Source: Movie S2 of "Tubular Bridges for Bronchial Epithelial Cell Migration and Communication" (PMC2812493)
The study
The authors culture primary human bronchial epithelial cells (EPs) alone, with primary human aortic endothelial cells (ECs) or with lung fibroblasts. In co-culture with ECs, the EPs gather into multi-layered masses called EP islands, surrounded by a monolayer of ECs. Long, thin EP structures joining islands are called EP bridges. The authors examine their structure, behaviour and regulation using fixed staining and live imaging.

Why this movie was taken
It is part of the live description of EP bridges in EP/EC co-cultures; no drug treatment is stated. It is time-lapse phase-contrast light microscopy (inverted microscope, 10x phase lens, digital camera), with no fluorescent marker, so colours report no molecule. Single panel with black side borders. The long, thin structure across the middle is an EP bridge; an EP island is at the top left. The printed clock runs from 0 h to 10 h; the frame interval is not stated. Scale bar 50 µm.

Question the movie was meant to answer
What, if anything, changes in an EP bridge and its contents over several hours?

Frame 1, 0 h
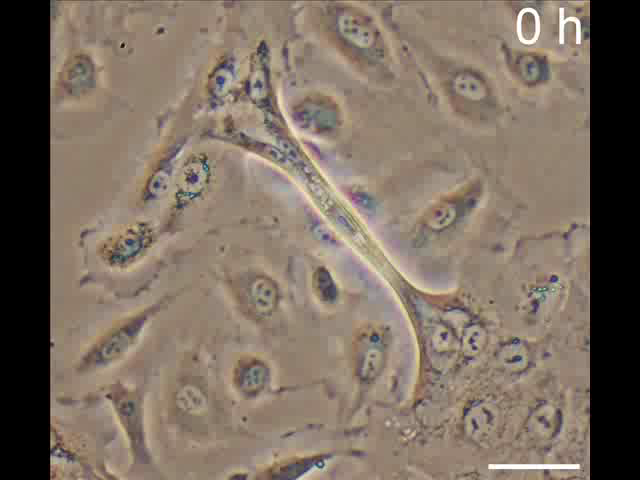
Primary bronchial epithelial cells here share a dish with aortic endothelial cells, and the two populations have sorted: the EPs cling to one another in islands, while the broad, flat cells around them, each with an oval nucleus and clear nucleoli, are probably the EC monolayer. Epithelial cells generally hold together through cadherin junctions coupled to contractile actomyosin, so a strand between two EP groups could carry tension as well as keep them in contact.

At 0 h the bridge is already formed, roughly 100 µm long and only about 10 µm wide at its waist. It splits into two limbs at the island and fans out at the other end into granular cells with large nuclei, probably a second EP group. Its smooth, inward-curving edges suggest a cable under tension, and its strong phase halo suggests a thick structure standing above the monolayer. Nuclei of neighbouring cells lie close against its flanks, perhaps partly beneath it.

The bridge is not uniform inside: the half nearer the island holds granular material and elongated profiles that may be nuclei, so it probably contains cell bodies, whereas the far half looks smoother. One frame cannot show whether these contents are fixed or travelling, or whether the bridge is stable; the next hours test that.

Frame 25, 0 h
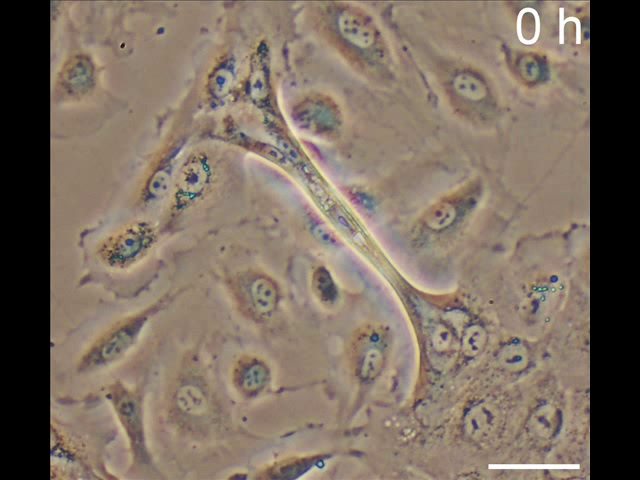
The bridge and its neighbours hold still here. The clock has not left 0 h, and the bridge's waist, forked base, internal granules and surrounding nuclei all keep their places. The contents look crisper only because the video image has sharpened, so nothing has entered or moved along the bridge. Because little or no biological time may have passed, this says nothing yet about long-term stability.

The clearer view fits the idea that the bridge contains cell material but does not prove whole cell bodies. Small oval profiles, some with dark spots, sit where the two limbs merge, and one about 7 µm long and 3 µm wide lies lengthwise in the mid-bridge beside fine parallel lines. Nuclei in the two EP groups are roughly 12-17 µm across, so the mid-bridge oval could be a strongly squeezed nucleus, a nucleolus within a stretched one, or a large vesicle. The lines could be borders between stretched cells or cytoskeletal bundles; phase contrast cannot tell them apart. The lengthwise alignment fits EPs drawn out along a tensed strand, and these profiles give landmarks for judging later whether material travels through it.

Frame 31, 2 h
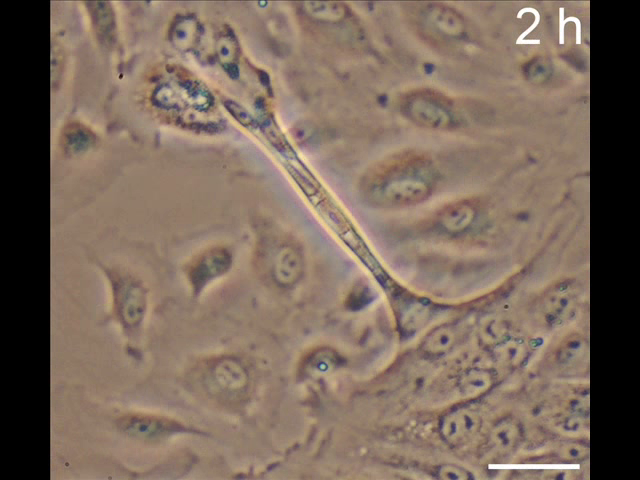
The EPs at the island end regather while the bridge survives two hours of rearrangement. At 0 h granular EPs trailed away from the lower limb as a loose chain; by 2 h similar cells, with the same bright granules around their nuclei, are bunched tightly at the bridge's end, probably the same ones moved by some 40 µm. The upper pair of EPs lies roughly 20 µm farther from the mid-bridge. The open fork has closed to a narrow base in which a long cell with a clear oval nucleus and nucleolus now lies, so the bridge is straighter and longer. This fits cohesive EPs pulling together, although whole-field drift could add to displacements within the field.

Inside, the small lengthwise oval and the bright gap beside it remain near mid-bridge, probably the same landmarks as before. Next to them, the granular stretch nearer the island has given way to slender profiles separated by a sharp cross-line, perhaps a cell-cell border. The far half, smooth earlier, now contains dark material. Contents may be shifting or re-stretching within the bridge, but two snapshots cannot show direction or one-way transport.

At the far end, tightly packed cells share a long curved margin, strengthening the case for a second EP group. Several flanking neighbours, probably ECs, have moved away without the bridge collapsing, so it does not seem to depend on those particular cells.

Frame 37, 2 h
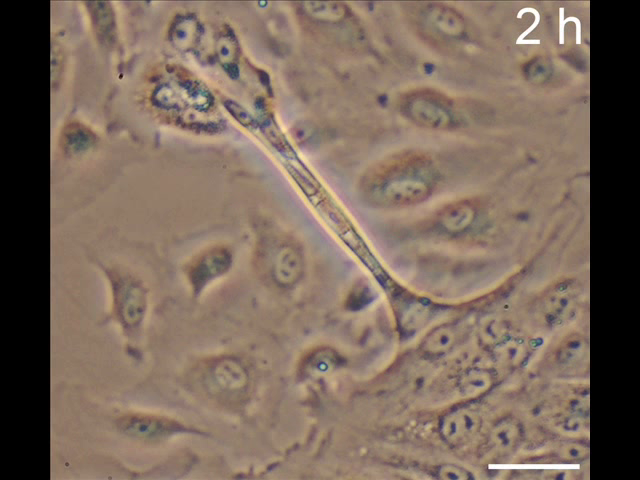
The bridge and its surrounding cells do not visibly change here. The clock stays at 2 h, and every nucleus, granule and edge keeps its place, even in cells that shifted between 0 h and 2 h. This is probably the same recorded moment held on screen, so it says nothing about whether the bridge's contents pause or keep moving.

The steady view does sharpen the picture of how the bridge is built. Near mid-bridge, two cross-lines about 25 µm apart enclose a granular segment with a small oval profile. This could be a single EP spanning much of the strand with neighbours joined end to end on either side, or cytoplasm lying between clear compartments. The oval is only about 7 by 3 µm, much smaller than the nuclei in either EP group, so it need not be a nucleus. The cross-lines span only about 8 µm of the bridge, and a pale band runs unbroken beside them. Any tension could therefore pass along the side of the segment even if the lines are cell junctions. The segment is a useful marker for testing whether material travels later.

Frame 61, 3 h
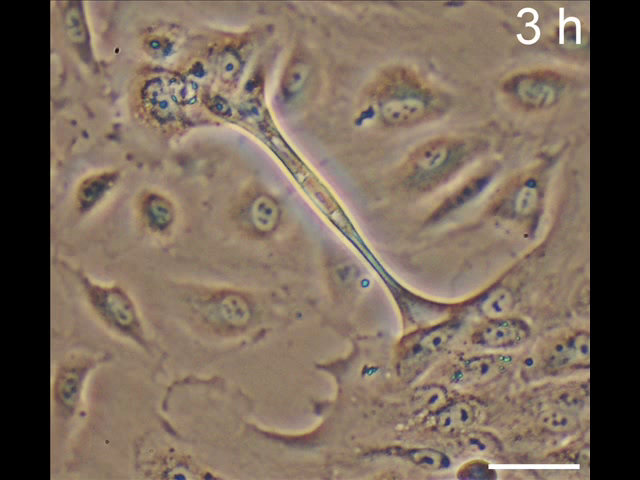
Material inside the bridge is shifting along it. The marker segment, with its small oval profile between two cross-lines, has moved about 13 µm toward the island, while the far base has hardly moved. The segment is still about 25 µm long, so it was carried or crawled as a unit rather than being stretched. The cross-lines moved with it, so they are lasting borders of the segment rather than chance folds, either cell junctions or the walls of the clear spaces beside it. Behind it, the stretch toward the far group has become longer, thinner and smoother, probably cytoplasm of trailing cells being drawn out. Active crawling and a pull from the island could both produce this, and one step does not establish steady transport.

The island EPs have regathered, closing the gap between the limbs into one broad base, which fits cohesive, contractile cells drawing together.

Flanking cells, probably ECs, have shifted roughly 30–50 µm relative to both EP groups, and those that can be matched went the same way, yet the bridge stays intact. Its hold therefore seems to come mainly from its EP ends, not from these neighbours.

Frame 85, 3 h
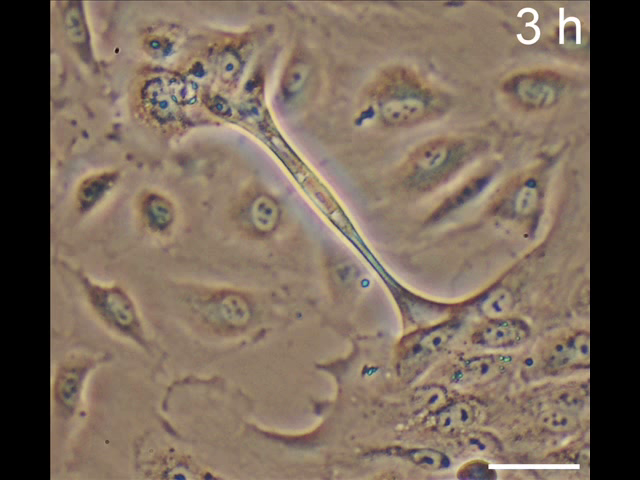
The bridge, both EP groups and the flanking cells do not visibly change here. The clock stays at 3 h, and the marker segment with its small oval profile and two cross-lines keeps its place. This is probably one recorded moment held on screen, so it does not show that material in the bridge has stopped moving.

The held view does show how the bridge is anchored at its far end. The thin, smooth strand flares into a triangular web with no clear nucleus, which meets a nucleated EP along a sharp line, probably a cell border. One side of the web runs without a break into the long, inward-curving margin of the far EP group. If the strand is under tension, this shape would spread the load over several cells rather than one attachment point. The web could be the stretched cytoplasm of a cell whose nucleus lies elsewhere, but phase contrast cannot show which cell owns it.

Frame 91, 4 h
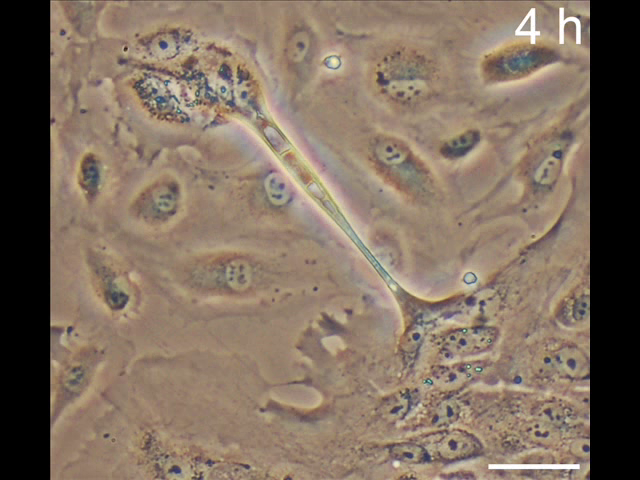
The marker cell keeps travelling through the bridge toward the island. Its granular segment has advanced roughly 15–20 µm in this hour while both bases stay nearly in place. That makes a second step in the same direction, which strengthens the case for sustained movement of cells along the strand, though still not for one-way traffic overall. The segment is slightly shorter, about 22 µm, and pale compartments ahead of and behind it have also shifted, so adjoining cells probably move with it as a joined train. The strand behind is still long and thin, fitting cytoplasm drawn out from the far end. Active crawling and pulling by the island remain equally possible.

The island EPs have drawn into a more rounded, compact mass, as contractile, cohesive cells would. At the far end, the web has narrowed and an EP nucleus now lies close beneath it, perhaps as that cell is pulled toward the bridge. Neighbouring cells, probably ECs, keep migrating and reshaping; one spindle-shaped cell has apparently shortened by half, without disrupting the bridge.

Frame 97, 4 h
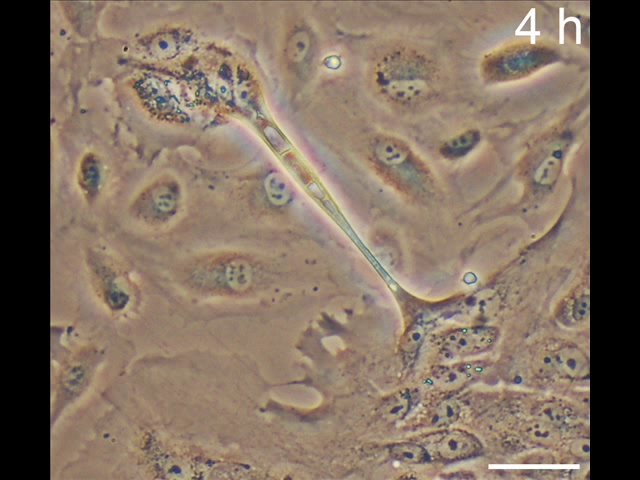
The bridge, both EP groups and the surrounding cells do not visibly change here. The clock stays at 4 h, and the granular marker segment, its cross-line and the pale compartments keep their places. This is probably one recorded moment held on screen, so it does not show that the marker cell has paused on its way to the island.

The held view does strengthen the idea that the bridge could carry load along its sides. Smooth, pale compartments with no clear nucleoli lie ahead of and behind the granular segment, while thin strands along the bridge's edges appear to run past them unbroken. The compartments could be clear cytoplasm, large vacuoles or fluid-filled gaps between cells; phase contrast cannot decide. If the edges bear the tension, material could shift inside the bridge without breaking its mechanical link, though that is a guess.

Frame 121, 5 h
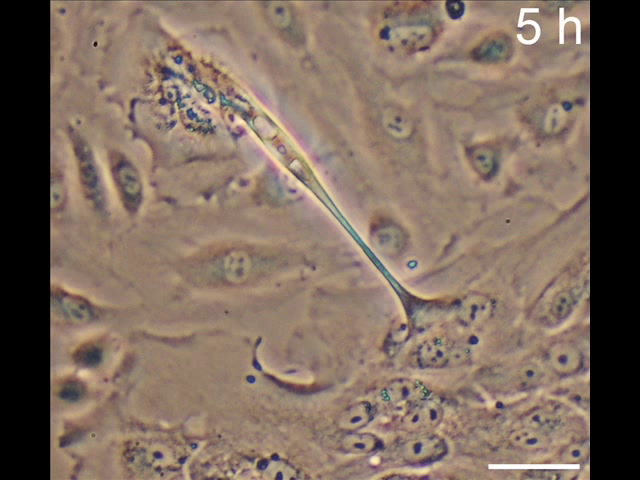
The marker cell makes a third consecutive step toward the island, advancing about 14 µm, so movement of material through this bridge now looks sustained. The pale compartment behind moves about as far, but the one ahead advances only about 8-10 µm, so the train is bunching up at the island and the granular segment has shortened to about 16 µm. The far base barely shifts, and the thin, smooth strand behind lengthens by roughly 15 µm, as if cytoplasm is being drawn out. Crawling or a pull from the island could each do this. The small profile in the marker is now a rounded ring with a clear centre, only about 5 µm wide, which fits a vesicle better than a nucleus.

The island did not stay rounded: its EPs now stretch along the bridge's axis and merge with its thickened end. Far EPs slide about 15-30 µm past the nearly fixed web, which now ends on two nucleated cells, so this anchor probably tolerates rearrangement. Nearby cells, probably ECs, respread without breaking the bridge.

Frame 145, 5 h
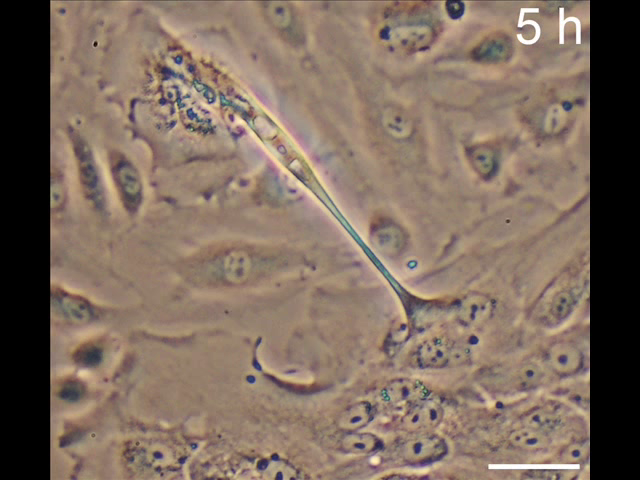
The bridge, both EP groups and the neighbouring cells do not visibly change here. The clock stays at 5 h, and the marker segment, the pale compartments and the surrounding nuclei keep their places. This is probably one recorded moment held on screen, so it does not show that the cells have stopped moving toward the island.

The held view does show how unevenly the bridge's cell material is now distributed. The half nearer the island is roughly 15 µm wide and holds the granular segment and compartments, while the far strand narrows to about 5 µm and shows no nucleus over some 70 µm. Nuclei in the far EP group are mostly wider than that strand, so it is probably drawn-out cytoplasm rather than a row of cell bodies. If another far EP were to enter, its nucleus would have to squeeze or the strand would have to widen, which later hours could reveal.

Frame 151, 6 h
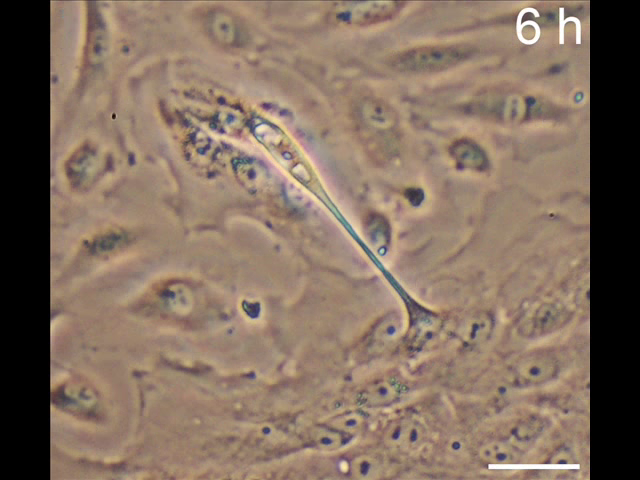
The marker cell stalls: after three hourly steps toward the island, its round profile keeps the same distance from the far web. The whole bridge shifts only about 4–5 µm, the marker and both bases of the thin strand together, so this is drift or bodily displacement rather than travel. Movement through the bridge, which I called sustained, is therefore intermittent at least.

The island now comes to the bridge instead. Its EPs retract their long upper extension and regather around the bridge's end, with a nucleated granular cell, probably an EP, lying along its flank. The pale compartment ahead of the marker has lengthened within a rounder end, perhaps by swelling or as cells jam there.

At the far end, an EP nucleus has closed roughly 15 µm on the shortening web and now sits just beneath it. It could be preparing to enter, or simply being pulled into the anchor; the strand remains thin and without a visible nucleus. Neighbours, probably ECs, keep rearranging without disturbing it.

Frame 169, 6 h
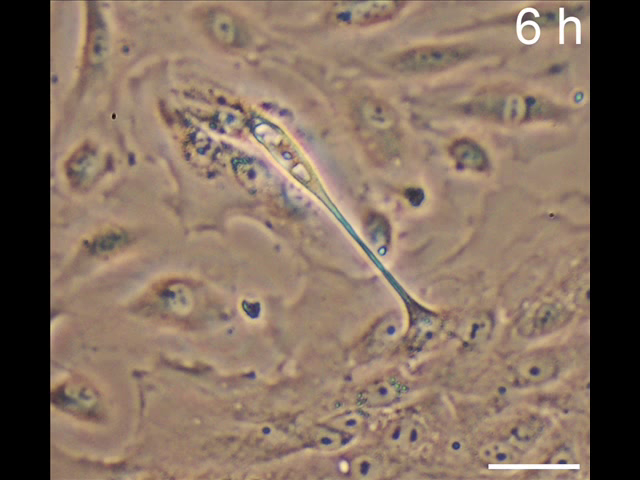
The bridge, both EP groups and the neighbouring cells do not visibly change here. The clock stays at 6 h, and the marker's round profile, the pale compartments and the nucleus beneath the far web keep their places. This is probably one recorded moment held on screen, so it cannot show whether the marker cell's stall continues.

The held view does weaken my picture of a joined train of cells. The granular segment and both pale compartments share one smooth, spindle-shaped outline about 50 µm long, which tapers into the thin strand with no obvious border. The cross-lines I took for cell junctions coincide with the compartments' rims, so they could equally be the walls of large vacuoles. The swelling may therefore be a single vacuolated EP trailing a long process, although several tightly wrapped cells remain possible; a junctional marker would be needed to tell.

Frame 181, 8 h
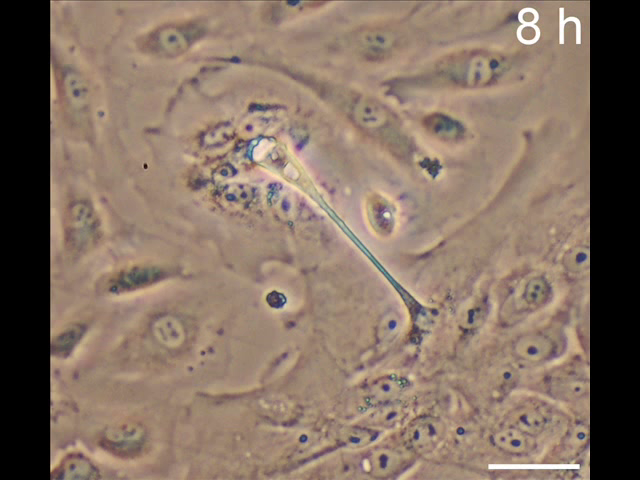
The EP material at the bridge's island end bunches up instead of travelling on. The swelling shortens from about 50 to 35-40 µm and broadens to nearly 20 µm. Relative to the far web, its tip draws back roughly 10 µm, while the marker and rear compartment gain only about 5 µm in two hours, far less than their earlier ~14 µm per hour. Contraction, or resistance from the surrounding EPs, could do this. The front compartment deforms from elongated to rounded without disappearing, which fits a fluid-filled vacuole or gap better than a stiff structure.

Island EPs now crowd around that end on several sides, probably re-forming a compact island with the bridge embedded in it. A neighbour, probably an EC, stretches a long curved process partway around them.

At the far anchor, the EP nucleus that was beneath the web now appears to lie against it, but none has entered the strand. The strand stays thin and taut-looking, pivoting a few degrees, so the connection persists while its ends remodel.

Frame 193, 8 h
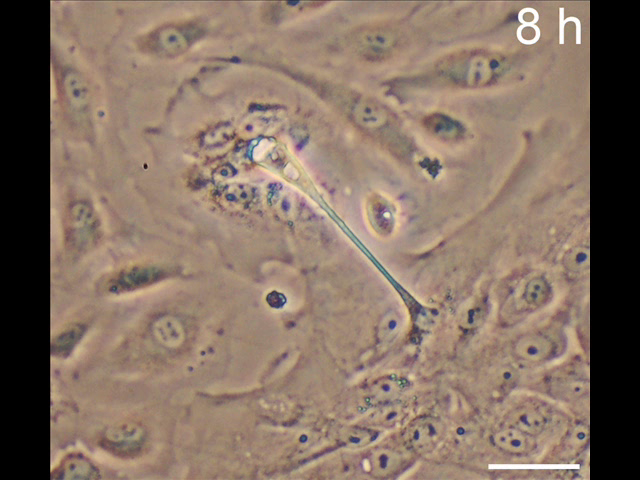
The bridge, the island and the neighbouring cells do not visibly change here. The clock stays at 8 h, and the vacuole-like compartments, the thin strand and the surrounding nuclei keep their places. This is probably one recorded moment held on screen, so it cannot show whether the bunching at the island has finished.

The held view does suggest how the bridge meets its island. About half a dozen nucleated EPs lie fairly flat around the bridge's end, while the swollen tip is strongly refractile, so it probably sits partly on top of them, as expected in a multi-layered island. The tip still ends in its own scalloped rim, perhaps folded membrane, small blebs or vesicles squeezed against the island cells. The bridge's material therefore looks attached to the island without having visibly merged into it, although phase contrast cannot reveal junctions hidden underneath.

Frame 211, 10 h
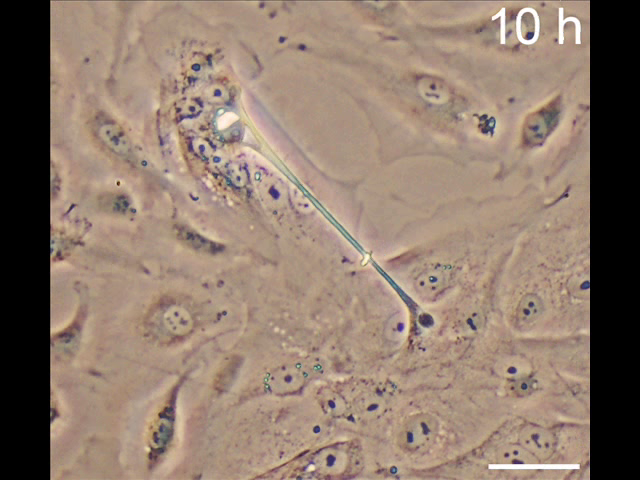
The swollen material at the island end rounds up and largely separates from the bridge, settling among the island EPs as a body about 15-18 µm across. It still holds a large pale vacuole and a small round profile like the marker's, so these contents probably left the strand. They lie roughly 25 µm farther from the far anchor than before. Nearby island nuclei seem to have moved about 10-25 µm the same way, so the body was probably at least partly carried by the island rather than crawling alone.

The bridge lengthens by about 20 µm and becomes slender along most of its length, ending in two thin limbs around a clear gap, perhaps the opened rear compartment. One limb passes the rounded body to reach the island directly, which weakens my idea that bridge and swelling were simply one vacuolated EP.

The far anchor hardly moves, fitting stretch by the receding island. An EP with bright granules, probably the one that had come up against this anchor, now lies on the strand's other flank. It therefore seems to have slid past the attachment rather than entered the bridge. A dense round body about 8 µm across at the anchor and a bright bead on the strand are new; either could be cell material or dead-cell debris. Overall, the connection outlasts ten hours of changing contents.

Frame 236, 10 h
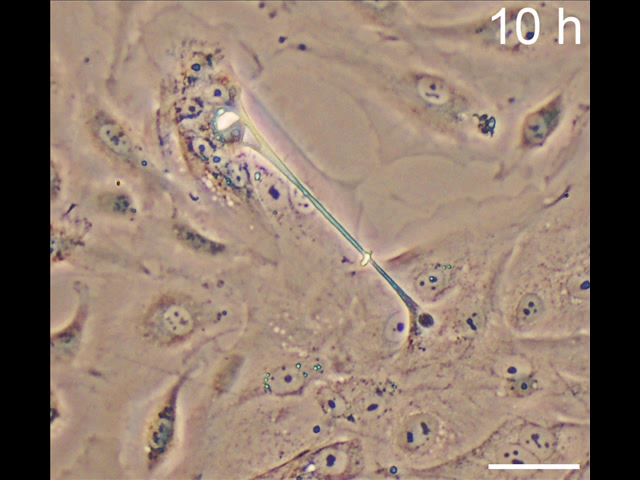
The bridge, the island and the surrounding cells do not visibly change here. The clock stays at 10 h, and the rounded body, both limbs, the bright bead and the nearby nuclei keep their places. This is probably one recorded moment held on screen, so it cannot show whether the rounded body goes on to integrate into the island.

The held view does show what is left of the bridge. It runs almost straight for about 150 µm, is only about 3-4 µm wide along much of its length, and shows no nucleus in its slender part. The island nuclei are several times wider, so this part is probably cytoplasmic processes rather than cell bodies. Its straightness and the inward-curving limbs fit a strand under tension, though only cutting or relaxing it would test that. Over ten hours, then, EP material shifted toward the island intermittently while the connection persisted; regular or two-way traffic was not shown.

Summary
Bronchial EPs cohere into groups joined by a raised strand, while neighbours, probably ECs, migrate past. At 0 h the bridge is about 100 µm long and 10 µm wide, with granular contents near its forked island base. By 2 h the trailing island EPs have bunched up and the fork has closed. Between 2 and 5 h a granular segment, probably part or all of an EP, advances toward the island in three steps of about 13-20 µm, roughly 50 µm relative to the far web, while the strand behind thins to about 5 µm. By 6 h it stalls as island EPs gather around the bridge's end, and by 8 h the swelling has bunched up. By 10 h a rounded, vacuolated body sits among the island EPs, probably partly carried there by island movement. The bridge persists, about 150 µm long, 3-4 µm wide in much of its length and without a visible nucleus. Its straightness and curved bases fit tension, probably borne by cohesive, contractile EPs, though force was not measured. In other work, keratinocytes form suspended epithelial bridges that rely on contractile actin bundles (PMC4309897). Crawling and pulling by the island could both move the contents.

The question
Partly answered. The bridge persists as a connection for ten hours but lengthens, thins and remodels at both ends, and its contents shift toward the island. The 2 h to 5 h frames show this movement best, because the granular segment and its neighbouring compartments shift while the far web stays nearly fixed. The 6 h frame shows the stall, and the 10 h frame the emptied strand and rounded body. Hourly or longer gaps and absent labels leave open whether a whole nucleated cell, or only cytoplasm and vesicles, travelled; the small round profile is smaller than the EP nuclei. A companion movie of this study, described by its authors as a cell migrating through a bridge, shows a spindle-shaped swelling travelling at roughly 45 µm per hour between 5 and 12 h, so passage of a whole cell is plausible here, though slower. This movie does not show passage from one EP group to the other, two-way traffic, bridge formation or the driving force.

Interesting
1. The bridge's edges run past the granular segment and pale compartments (2-6 h), and two limbs enclose a clear gap at 10 h. The bridge could be a sleeve or tube with contents moving inside. Low to moderate confidence, since large vacuoles could look similar. Tunnelling nanotubes between cultured bronchial cells carry mitochondria and lysosomes (PMC6180646), but this bridge also holds far larger contents. Confocal sections with membrane and junction labels, or electron microscopy, would tell.

2. The strand lengthens and thins as its contents leave, yet stays straight and anchored while far EPs rearrange; one granule-marked EP probably slides from one side of the anchor to the other. In a companion movie a bridge instead shortens until its two islands merge. The strand here may be a tensed cytoplasmic cable whose length follows the islands' movements and which tolerates cell turnover at its ends. Moderate confidence. Laser cutting and recoil, live actin imaging and myosin inhibition would test this, and whether tension moves the contents.

3. The material reaching the island rounds up around a large, bright vacuole by 10 h. It could be an EP preparing to integrate, a stressed or dying cell, or a shed fragment. Low confidence in any of these. Cells in two companion movies keep similar bright vacuoles for 7-13 h, so the vacuole alone does not indicate death. A nuclear label with viability and caspase reporters, followed beyond 10 h, would separate them.

